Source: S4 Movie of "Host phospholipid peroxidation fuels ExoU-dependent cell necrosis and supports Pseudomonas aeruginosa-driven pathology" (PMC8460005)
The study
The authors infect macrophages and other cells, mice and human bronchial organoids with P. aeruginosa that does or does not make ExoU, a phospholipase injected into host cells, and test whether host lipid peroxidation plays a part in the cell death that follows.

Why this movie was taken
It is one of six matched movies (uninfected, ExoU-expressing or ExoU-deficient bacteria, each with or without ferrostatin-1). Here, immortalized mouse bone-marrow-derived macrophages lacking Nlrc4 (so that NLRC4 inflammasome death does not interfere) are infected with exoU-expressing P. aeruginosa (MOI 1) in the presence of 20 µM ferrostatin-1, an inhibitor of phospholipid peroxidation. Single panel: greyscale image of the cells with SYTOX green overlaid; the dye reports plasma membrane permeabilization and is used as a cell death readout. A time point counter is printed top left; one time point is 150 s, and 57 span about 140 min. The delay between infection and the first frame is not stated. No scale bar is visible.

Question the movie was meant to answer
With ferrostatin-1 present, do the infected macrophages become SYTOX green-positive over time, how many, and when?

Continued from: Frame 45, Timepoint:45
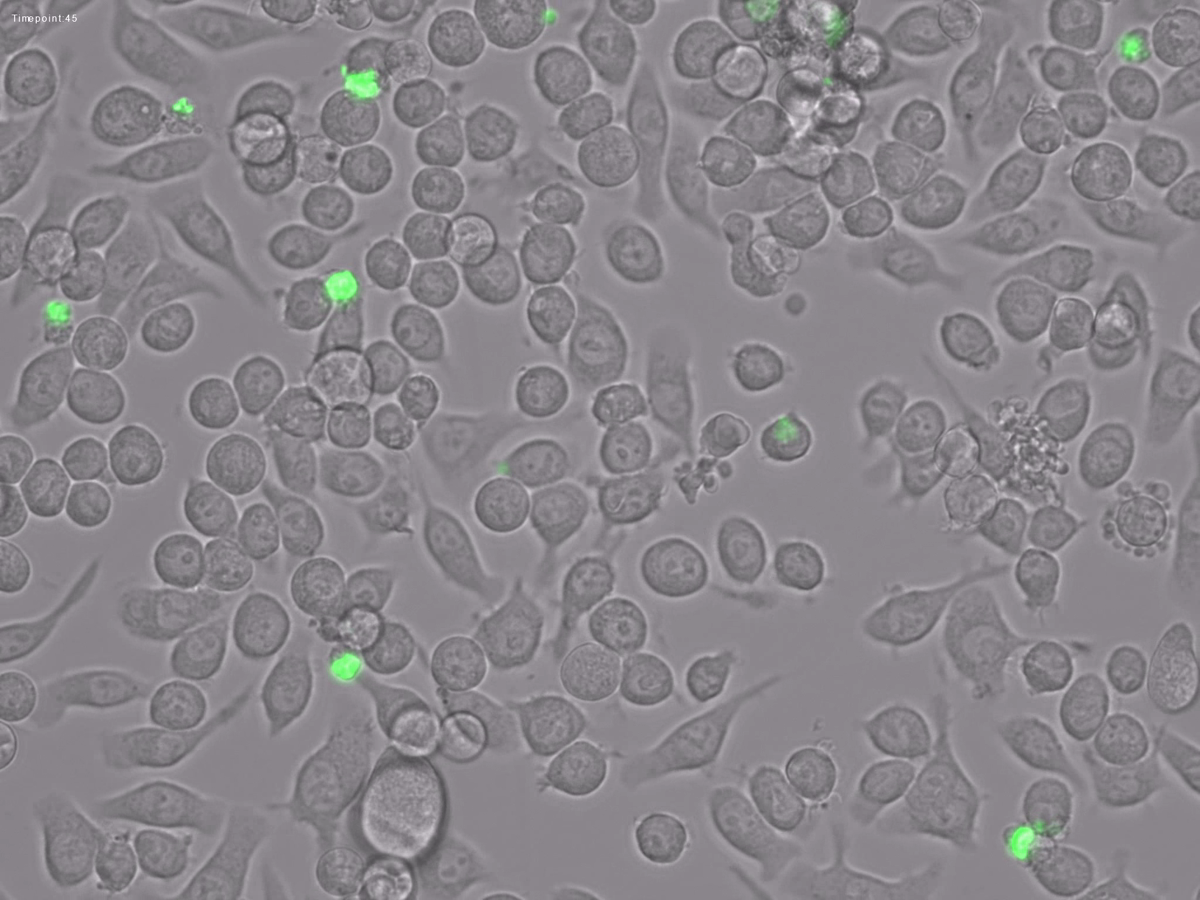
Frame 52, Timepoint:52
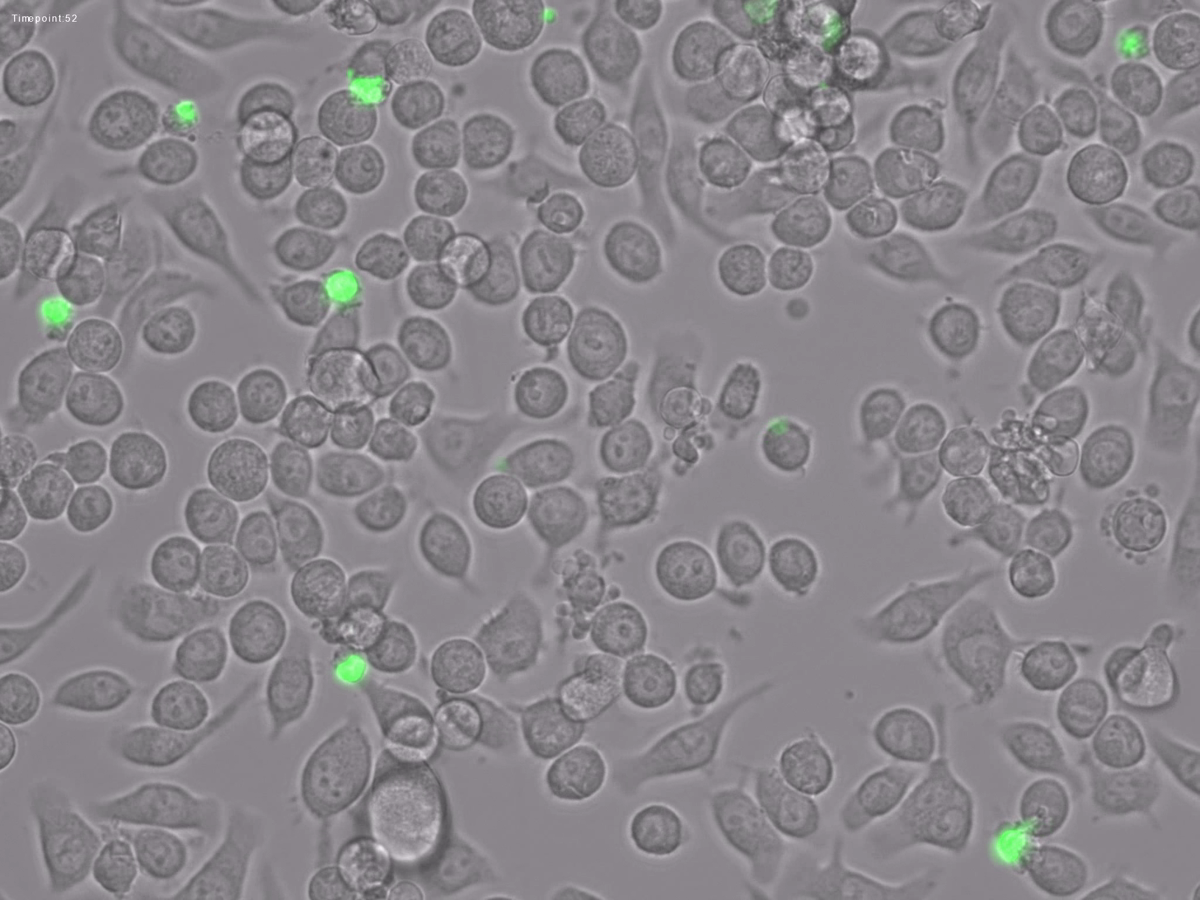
Dye entry has paused again: over about 17 minutes no previously intact macrophage clearly admits SYTOX, so the last interval's three losses have not started a wave. Two of those bodies, at the left and near the upper left, consolidate from patches into compact, brighter signals, the left one mostly within one or two time points. That fits dye filling the nuclear remains of already permeable cells; the body in the lower-right debris also keeps gaining signal.

Dye-excluding breakup continues. A spindle-shaped macrophage below the centre stays whole for several time points, then collapses into a chain of blebs within about two. At the left edge, a round cell has just turned granular while still excluding dye. A large pear-shaped cell at the right edge moves inward and rounds up, its narrow end pinching into a small lobe; its fate is open. The first rosette is still unstained after about 80 minutes, so its membrane is holding far longer than those of the small, fast-leaking cells.

The two-lobed cell above the centre becomes two smooth round cells, confirming division. Several spread cells pull in their extensions, through either ordinary retraction or early stress. About 127 minutes after the first frame, most macrophages keep their barrier.

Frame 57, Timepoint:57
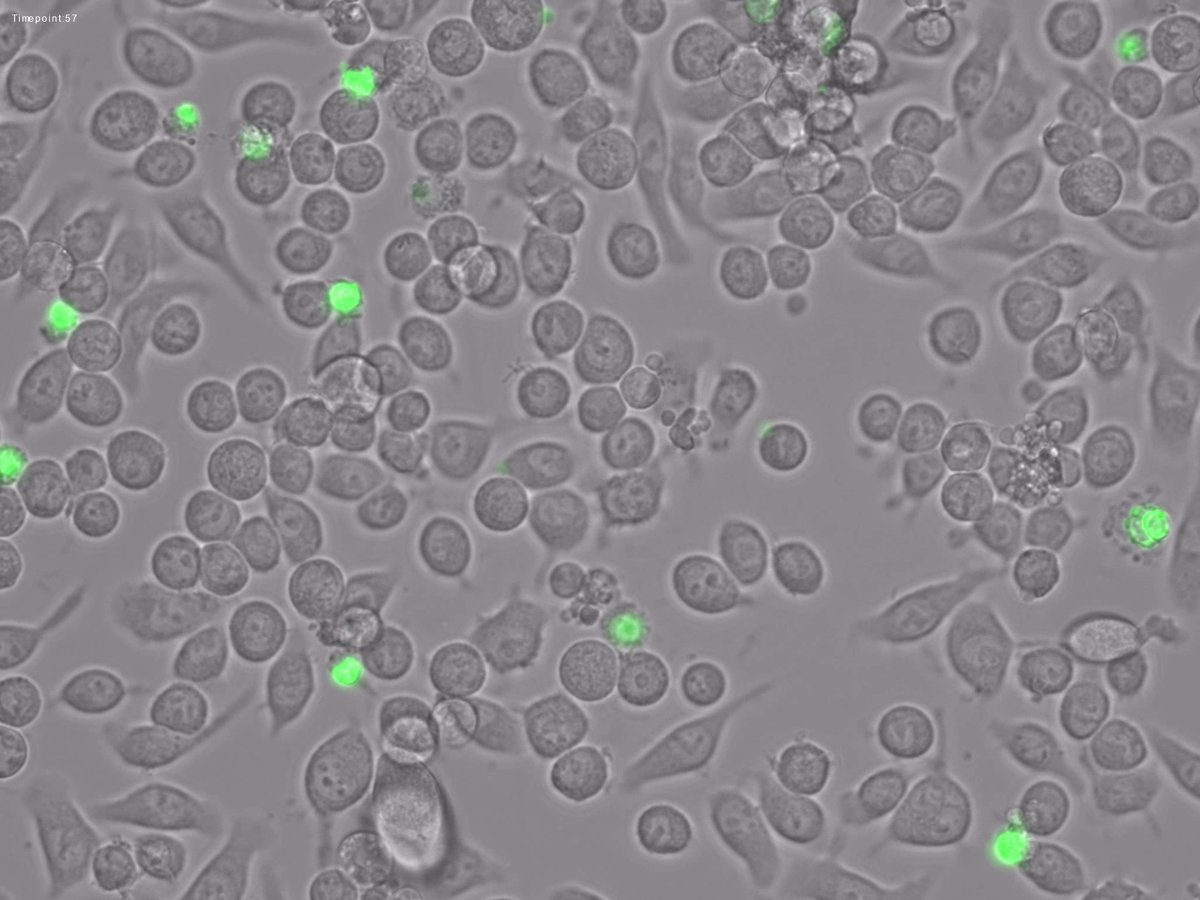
Macrophages now lose their membrane barrier faster than in any earlier interval: about five newly admit SYTOX within roughly 12 minutes. The granular cell at the left edge lets dye in at time point 53 and brightens over the next few. A smooth round cell beside the fragment chain below the centre is intact at 54; at 55 its outline has frayed and its nucleus stains, first as a ring, then filled in. The first rosette, sealed for nearly 90 minutes, takes up dye at 56 and doubles its signal by 57. A raised cell at the upper left and a granular one nearby stain only at the last time point, the latter faintly, and a third close by has turned granular without dye.

Leakage thus follows different delays: within one time point of visible collapse in several cells, but more than an hour after blebbing in the rosette. The heap of fragments at the right-hand cluster, from a different cell, still excludes dye.

At about 140 minutes, most macrophages remain unstained. The late rise fits ExoU damage that ferrostatin-1 slows but does not stop, perhaps through direct phospholipid cleavage. Only the matched movies can test that, and recording ends before a wave could be recognized.

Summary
P. aeruginosa's needle can inject ExoU, which cleaves host membrane phospholipids. Ferrostatin-1 should block peroxidation of those lipids, not the cleavage itself. SYTOX reports when a macrophage's membrane barrier fails. At the first frame nearly all macrophages exclude dye, apart from one bright body and some specks. One small cell or remnant stains at time points 7 to 8 (15 to 18 min). The rest keep crawling and spreading, and several divide. From time point 20 (about 48 min), a few macrophages bleb or fragment abruptly while sealed. One small lobed cell stains at time point 25 (60 min), a small body in the lower-right debris at 37 (90 min), three small cells at 40 to 44 (98 to 108 min), and about five cells from 53 to 57 (130 to 140 min). Most macrophages remain unstained at the end.

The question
Yes, but only a minority become SYTOX-positive. About eleven cells or remnants gain signal, one of them faintly, among well over a hundred in view; nearly half of the events fall in the last 12 minutes. Frames 1, 31, 45 and 57 show this best. The movie answers how many and when clearly, within its window. Whether ferrostatin-1 protects needs the matched movies: over the same 57 time points, about 34 new signals appear with ExoU-expressing bacteria and no ferrostatin-1, and about three to six in each of the uninfected and ExoU-deficient movies. So dye entry here is roughly a third of that without the inhibitor, yet above the controls. This is one field per condition, infection of individual cells is invisible, and the delay after infection is unknown. Sealed, fragmenting cells also mean that SYTOX undercounts damage.

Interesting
First, macrophages can fragment long before leaking: the first rosette (frames 20, 31, 45, 56) stays sealed for nearly 90 minutes, whereas small cells leak within minutes of collapsing. This could mean apoptosis followed by secondary necrosis, or different toxin doses; ExoU is known to cause blebbing before the membrane fails [PMC4111512]. But the uninfected matched cultures also contain sealed, fragmenting cells, so ExoU is not needed for such breakup. I am sure of the sequence, not the mechanism. Caspase reporters, a caspase inhibitor and fluorescent bacteria would test it.

Second, a giant cell below the lower-left cluster is spread at frame 1, rounded by 11 and still rounded or oval through 45, then elongated at 57, always dye-negative. Prolonged mitosis of a multinucleate cell or toxin-driven detachment could explain this, though large rounded cells in the uninfected cultures make the toxin less likely. The rounding is clear, the cause speculative; DNA and tubulin markers would help.

Third, the isolated macrophage carries a SYTOX-positive speck for the whole movie, at its edge or overlapping its body, and the speck looks smaller at the end. This may be stalled or slow uptake of debris, perhaps inhibited by bacterial effectors. Confidence is low; confocal imaging with a pH-sensitive debris label and effector mutants could decide.

